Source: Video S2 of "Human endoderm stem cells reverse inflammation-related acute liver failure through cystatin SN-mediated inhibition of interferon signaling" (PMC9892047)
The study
The authors transplant human endoderm stem cells (hEnSCs, derived from human embryonic stem cells) into rodents and pigs with drug-induced acute liver failure, and study how these cells affect liver immune cells, especially macrophages.

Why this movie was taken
It is an in vitro migration assay with two cell types in one well. EGFP-hEnSCs (H9-derived, carrying lentiviral EGFP, green) and macrophages (monocyte-derived macrophages and Kupffer cells) isolated from livers of rats with acute liver failure and labelled with the dye DiI-Ac-LDL (presumably the red/orange channel) were embedded in separate Matrigel drops, less than 500 µm apart, in a 24-well dish with medium. Single panel, live fluorescence imaging on an Operetta CLS system at 37 °C, 5% CO2, one image every 30 min for 24 h (48 frames in the file). No clock, scale bar or labels are visible in the first and last frames; the paper does not say which side each drop is on.

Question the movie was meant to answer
How do the two cell types, seeded apart, behave over 24 h, and do they move relative to each other?

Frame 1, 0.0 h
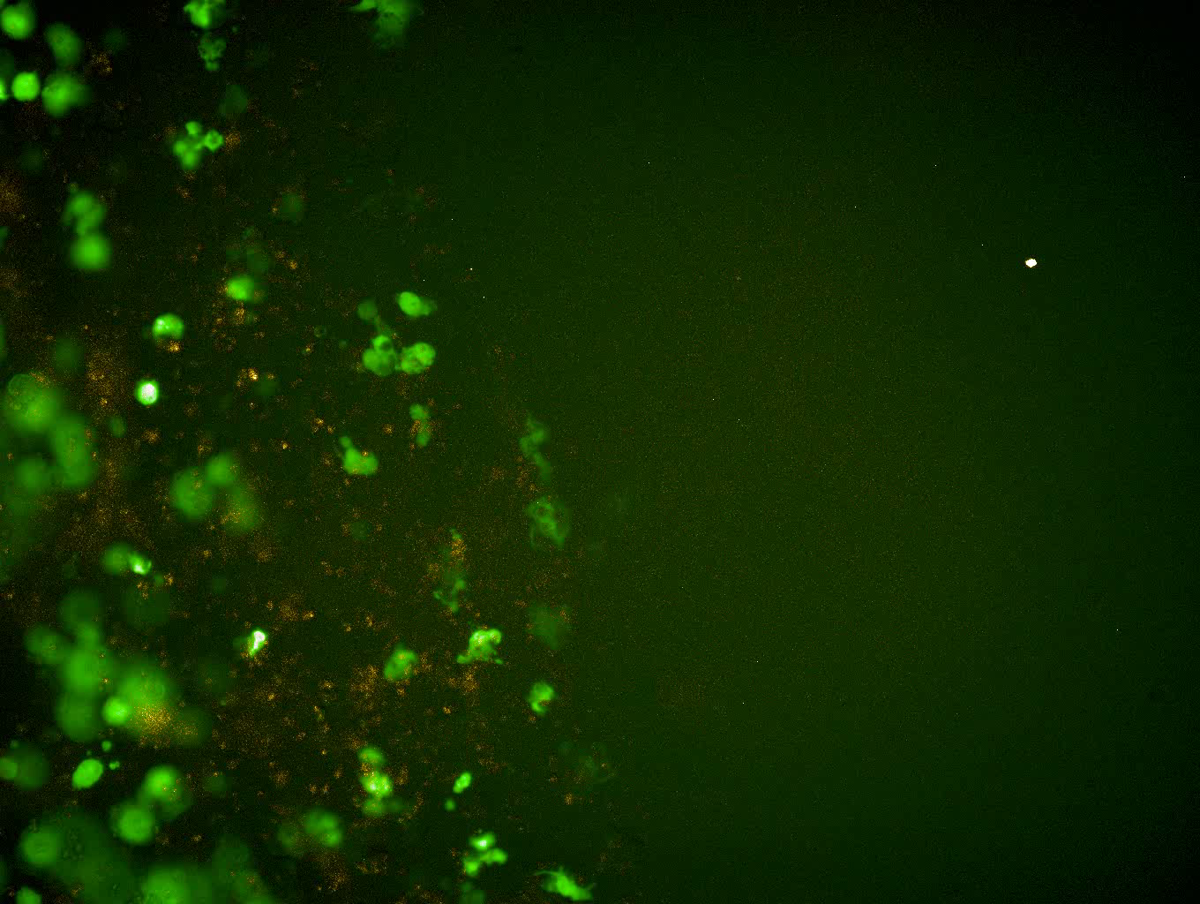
Two populations that would meet in an injured liver share this well: human endoderm stem cells expressing EGFP, and rat macrophages from failing livers. Endoderm progenitors are epithelial and usually cohere through cadherin junctions, but they can migrate; definitive endoderm commonly carries the chemokine receptor CXCR4. Macrophages take up DiI-Ac-LDL through scavenger receptors and store it in endosomes and lysosomes, so the dye should appear as granules inside them. In Matrigel, both must squeeze through or digest a laminin-rich matrix. The assay asks whether secreted signals, such as chemokines, draw either population across the gap.

At the start, the hEnSCs sit as single cells and small clusters at several depths, hence the many blurred ones, and they thin out toward a nearly empty region that is probably gel-free medium or the gap. Most are rounded, as expected soon after embedding, though several at the sparse edge have irregular outlines that could be early protrusions or blebs. The presumed DiI signal is faint, granular and already interspersed among the hEnSCs, with no distinct macrophage drop opposite. It may be macrophages above or below them, shed dye or debris, so a clean starting separation is not evident here. A few very bright compact cells may be dying. One frame cannot show migration.

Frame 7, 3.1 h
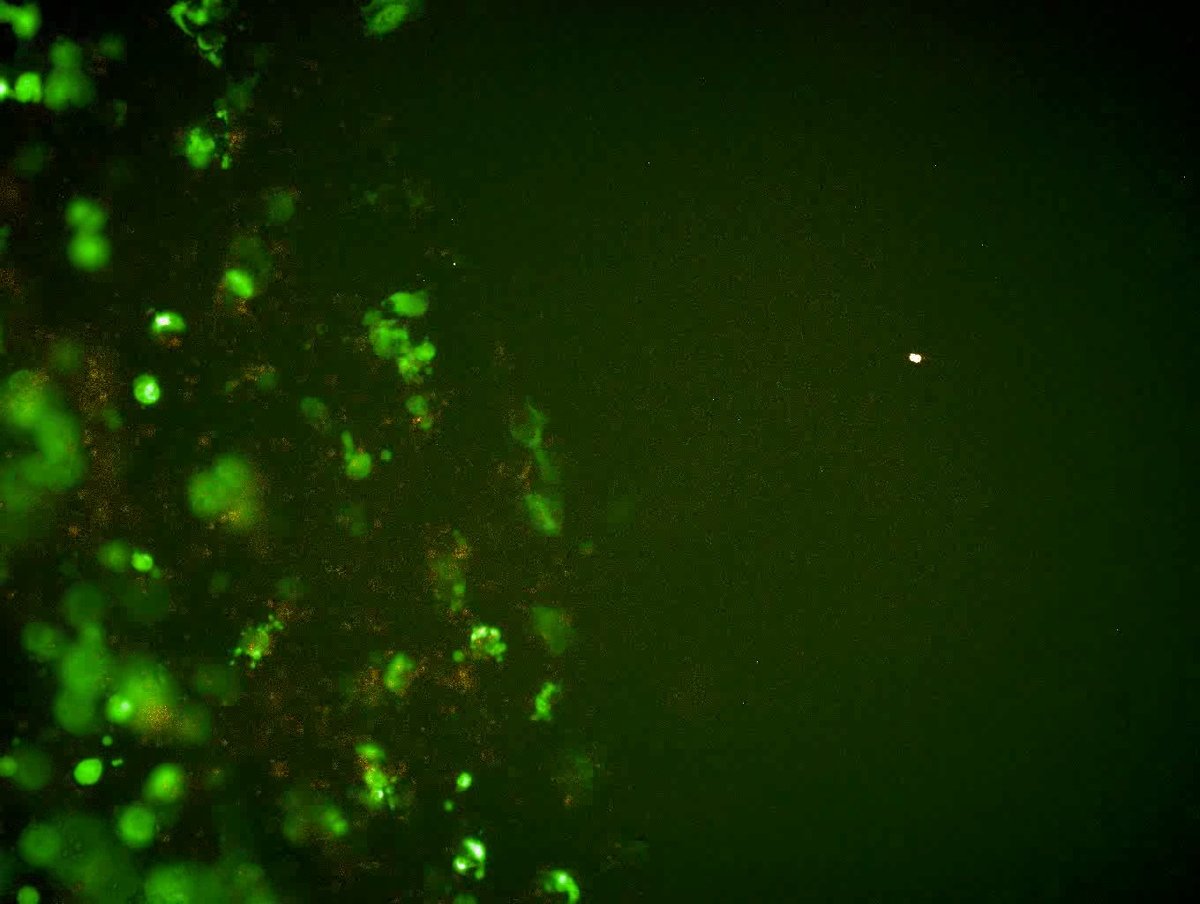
The hEnSCs are remodelling their surfaces while staying almost in place. At the sparse edge, two neighbouring cells stretch and become joined by a thin strand running along the margin rather than out into the empty region, and a nearby compact cell turns narrow and irregular. This fits actin-driven probing of the gel, but no front advances. Deeper in, a three-lobed cluster draws into a tighter mass, probably through cadherin adhesion and cortical tension.

One very bright, compact cell well inside the margin changes abruptly between 1.5 and 2.0 h: its intense core is lost and small EGFP-positive lobes and beads surround a granular DiI centre. A second bright cell, near the margin, is lobed from the start and keeps changing its lobes. Freshly plated human embryonic stem cells show both harmless dynamic blebbing and later, slower-retracting apoptotic blebbing (PMC6414319), and images half an hour apart cannot separate them. The presumed DiI granules dim by roughly half but keep their places, which bleaching or focus could explain.

The isolated bright speck travels about three cell widths toward the hEnSCs by 2.0 h, then almost stops, without visible protrusions, so it is probably drifting debris or a loose cell, not evidence of chemotaxis.

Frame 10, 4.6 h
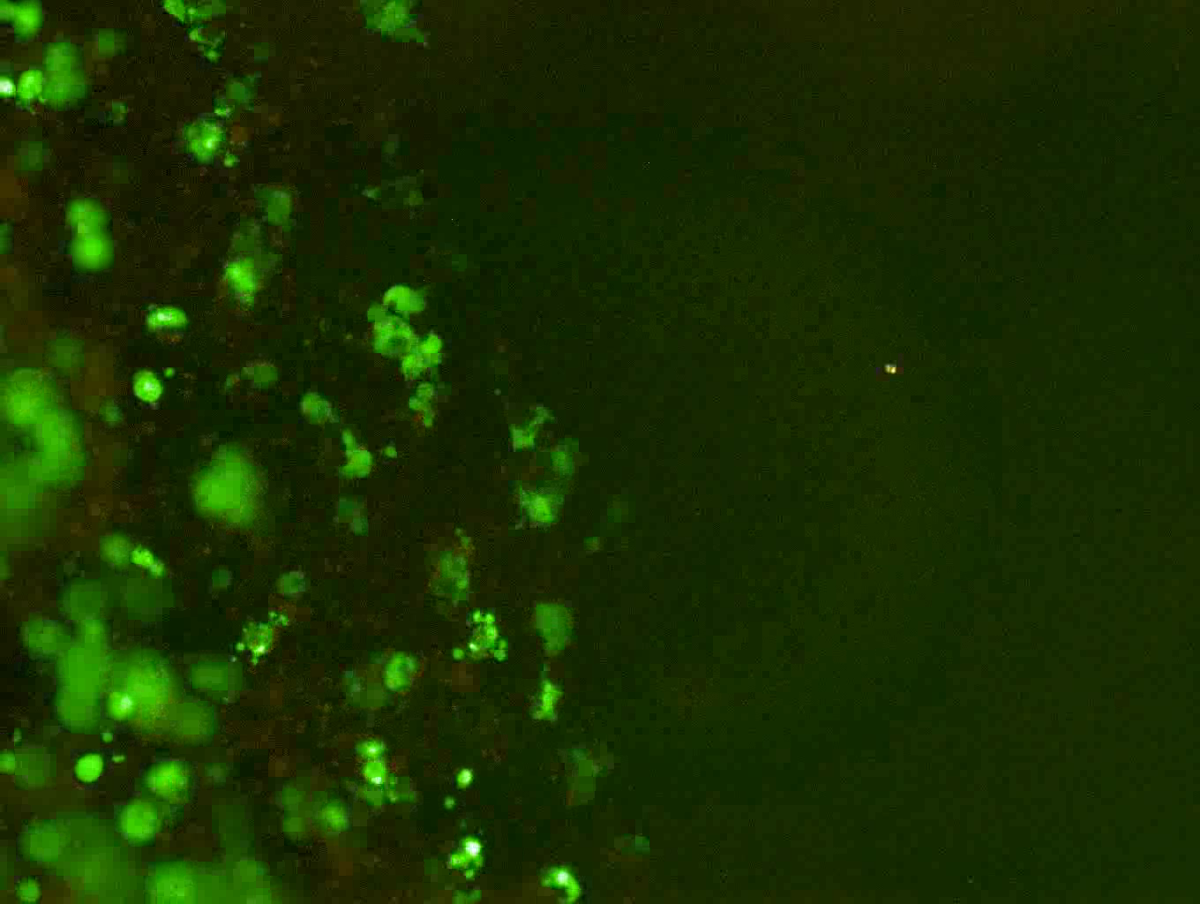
The hEnSCs at the sparse edge keep extending and retracting processes, and still make no net advance into the empty region. The strand joining the two edge cells shortens by 3.6 h into a distinct rounded body, so it was probably a third, stretched cell rather than a simple bridge. The upper cell contracts and becomes angular, with a faint thin line on its inner side that may be a retraction fibre; by 4.6 h the lower cell has short spikes, also pointing back among its neighbours. A narrow cell farther along the margin sends a fine process toward the cell beside it. This resembles Rac- and RhoA-driven cycles of protrusion and contraction, perhaps seeking matrix grip or neighbours.

The inner beaded cell keeps its beads, and the lobed cell near the margin breaks up into a similar cluster of small beads by 4.6 h. Beads that last for an hour or more fit apoptotic bodies better than rapidly retracting blebs, but neither cell has dispersed or been cleared. The presumed DiI, already dimming, fades abruptly between 3.6 and 4.1 h as the whole background changes, while blurred patches remain in the same places, so this is probably display or compression, not macrophage loss or departure.

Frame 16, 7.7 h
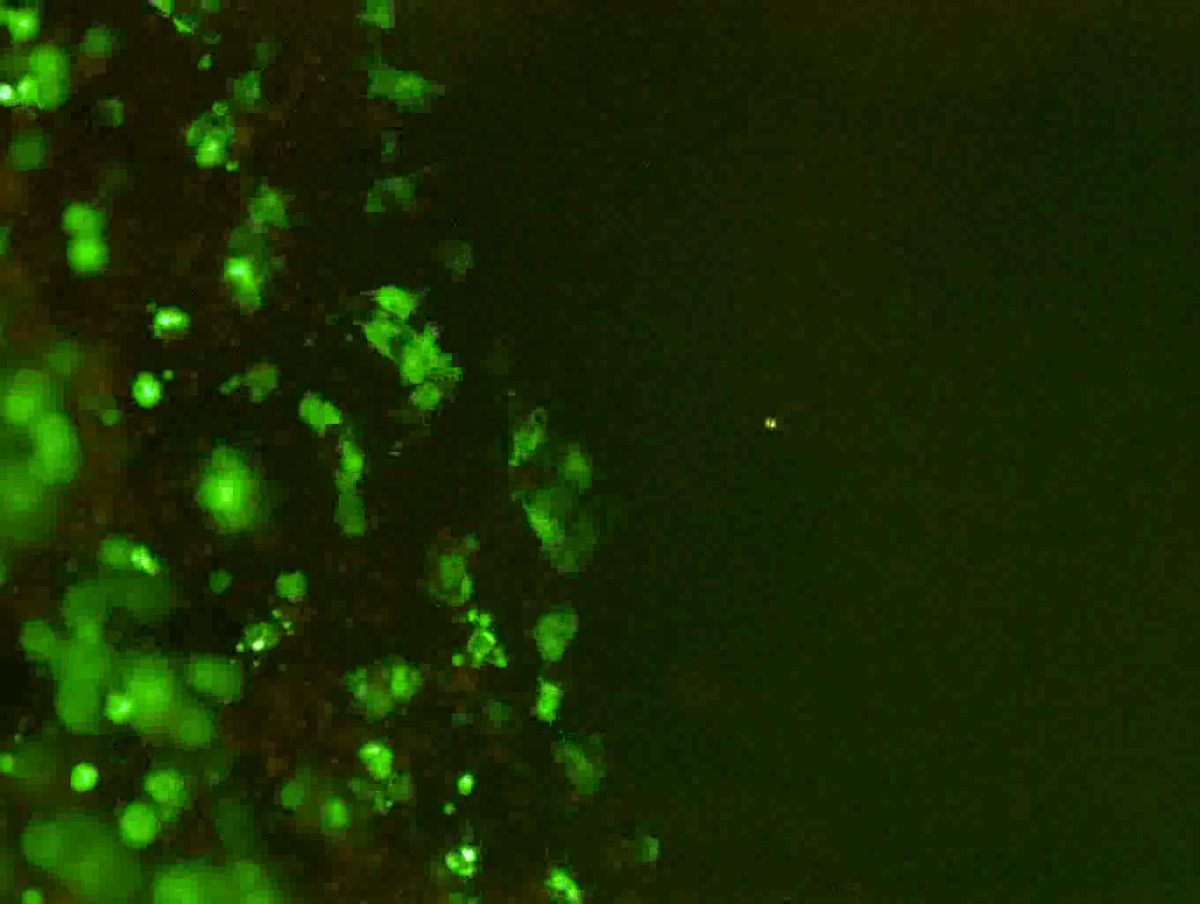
The hEnSCs move from probing to spreading, joining and, in at least one case, crawling. Near one end of the sparse margin, a cell travels a little over one cell width along the edge, mostly between 5.1 and 6.1 h, then spreads with pointed processes, while another EGFP-positive body follows behind it. This is the first clear translocation of an hEnSC, but it runs along the margin rather than across the empty region. The lower edge cell broadens into a thin sheet by 7.1 h, through lamellar spreading, contact with a dim neighbour, or both. Farther in, separate cells join into a short chain and the lobed group becomes angular and spiky; integrin grip on laminin and new cadherin contacts would probably explain this.

Both beaded cells still carry beads around a persisting central body, so no clearance is evident.

The isolated speck resumes its approach, covering about two cell widths before it slows and stops by 7.1–7.7 h. Its DiI-like signal makes a small macrophage or a labelled fragment plausible, but without protrusions, passive drift remains as likely as chemotaxis.

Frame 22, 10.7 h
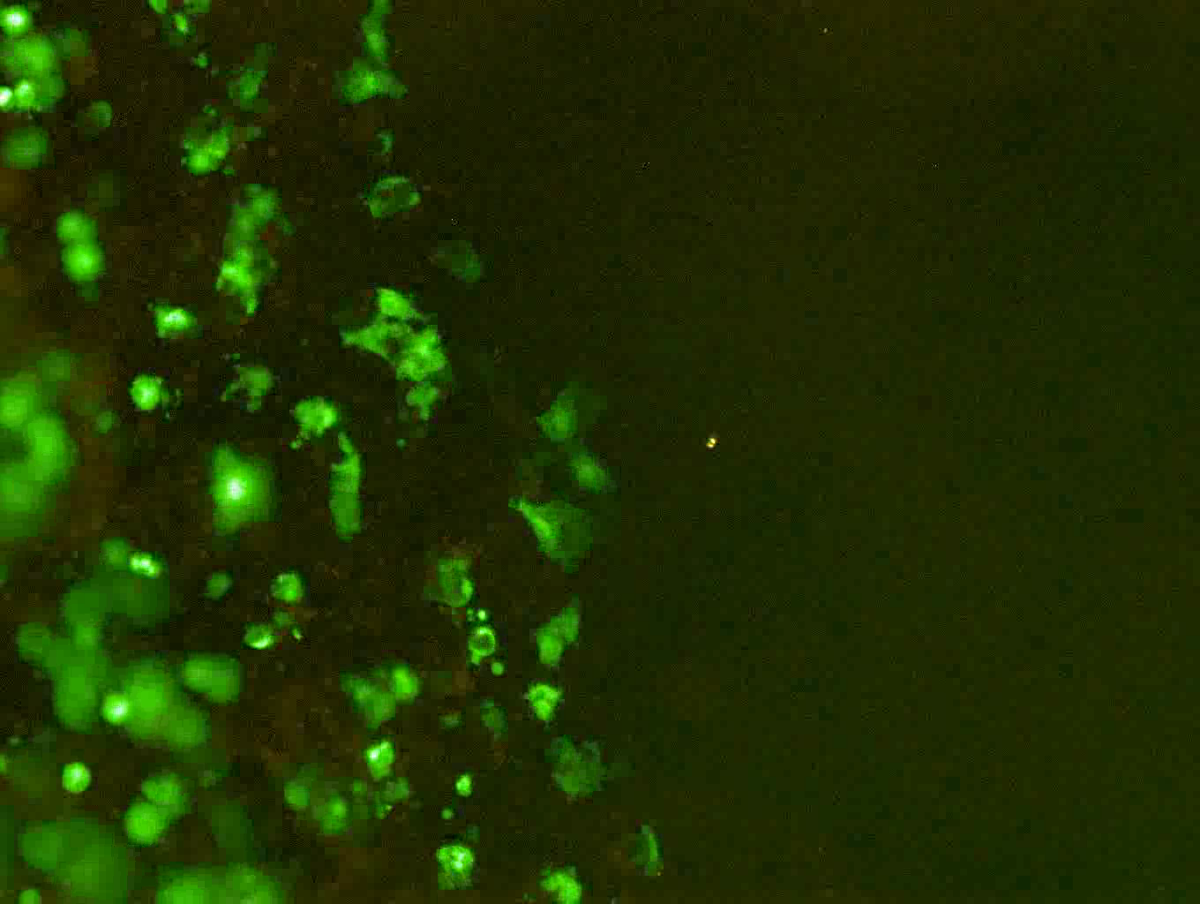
The hEnSCs at the sparse margin are polarising and rearranging their contacts rather than advancing. The broad group first draws into a ring by 9.7 h, then opens into three distinct bodies. Its upper cell shifts about half a cell width outward, and the lower one has a pointed inner end and a broad outer lamella. That looks like front–rear polarity, yet its outer edge gains almost nothing, so adhesion to neighbours may hold it back. Near one end of the margin, the previously crawling cell contracts and retreats inward by nearly one cell width between 8.2 and 9.7 h, then respreads as an elongating neighbour reaches it and the two join. Such a reversal shows that these cells do not yet hold a lasting direction.

Farther in, the spiky cluster spreads into a loose sheet with gaps and an inward process. The short chain separates into a ruffled cell and a smooth column, so its contacts were transient.

The two beaded cells both simplify: the inner one rounds into a smooth, bright body with few beads left, and the one near the margin resolves into a ring with fewer satellites. Bead retraction, dispersal or refocusing could explain this; engulfment is not visible.

The isolated DiI-like speck only paused: it moves just over one cell width toward the hEnSCs, fastest before 8.7 h. Sustained direction fits chemotaxis better than before, but drift remains possible.

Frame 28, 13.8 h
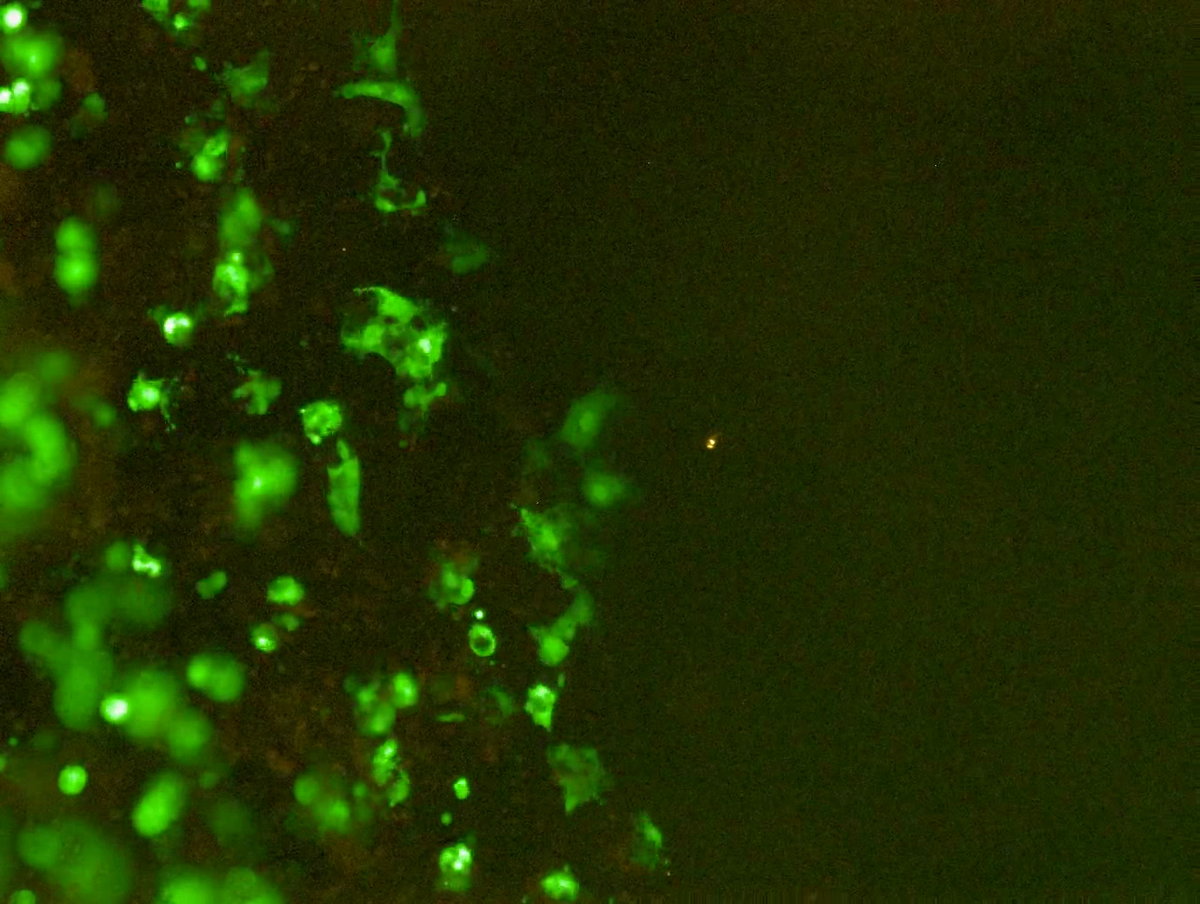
The hEnSCs are still reshaping vigorously, and a few at the sparse margin now gain a little ground. The upper body of the broad group shifts outward by roughly half a cell width as it stretches obliquely, and its neighbour by less; that neighbour sends a pointed process into the open space around 12.3–13.3 h, which is shorter by 13.8 h. The lower cell loses its outer lamella, becomes spiky and extends a thin process toward the cell below by 13.8 h. Lamella collapse with new contact probably reflects a switch in Rac/RhoA balance, so this is not a coordinated front.

Near one end of the margin, a cell narrows, then turns crosswise into a curved band after 12.8 h. A nearby ring-shaped cell opens into a crescent, joined by a fine strand to a small EGFP-positive body, through protrusion or retraction. Farther in, one rounded cell grows branched processes, while the perforated sheet holds together.

The beaded cell near the margin loses most of its satellites and becomes a smooth, intact ring with one bright bead beside it. The inner one is likewise a compact, smooth body. Neither disperses, which weakens the case that both are dying; reversible blebbing that has subsided is plausible, although a hollow ring could also be a swollen, damaged cell.

The DiI-like speck stays put throughout, which weakens the case for sustained chemotaxis; it may be trapped or adherent, or merely settled debris.

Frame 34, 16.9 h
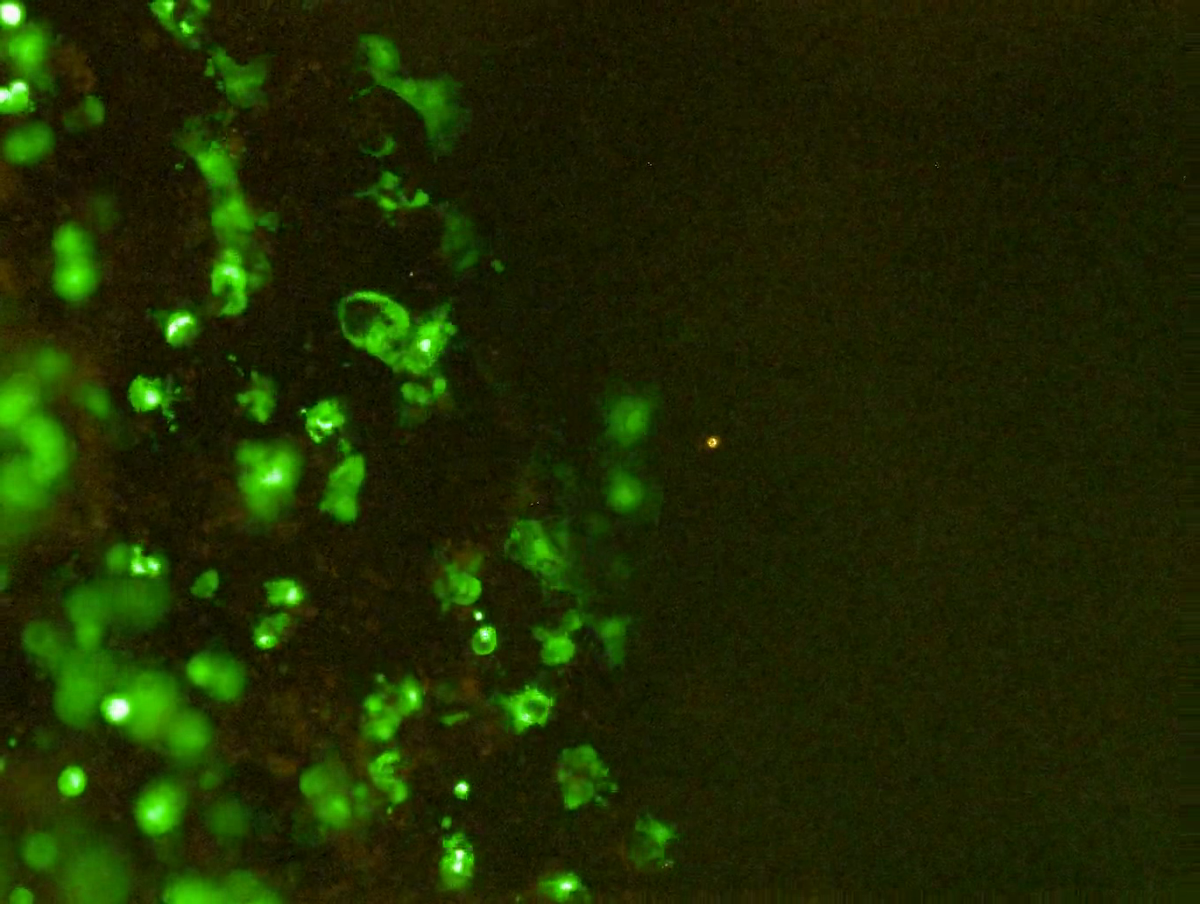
The hEnSCs at the sparse margin now make their clearest outward gains, still cell by cell. The upper body of the broad group moves outward by nearly one cell width and its neighbour by less; the upper one changes from elongated to compact, as if its rear caught up with its front. Below, a two-lobed cell separates into an inner rounded body and an outer, spread one. Two neighbours losing contact seems likelier than division, since no mitotic rounding is seen. Near one end, the curved cell flattens into a broad, outward-facing lamella, probably through Rac-driven actin.

Farther in, contacts strengthen: separate cells join into a continuous column from about 15.3 h, and an arm of the perforated sheet curls round to enclose a large dark space by 16.9 h. This could be a gap, a vacuole or an unlabelled cell; a true lumen would need polarity markers.

The DiI-like speck stays put, and no labelled macrophage population arrives. Outward spreading at several sites could reflect dispersal into free space as easily as attraction.

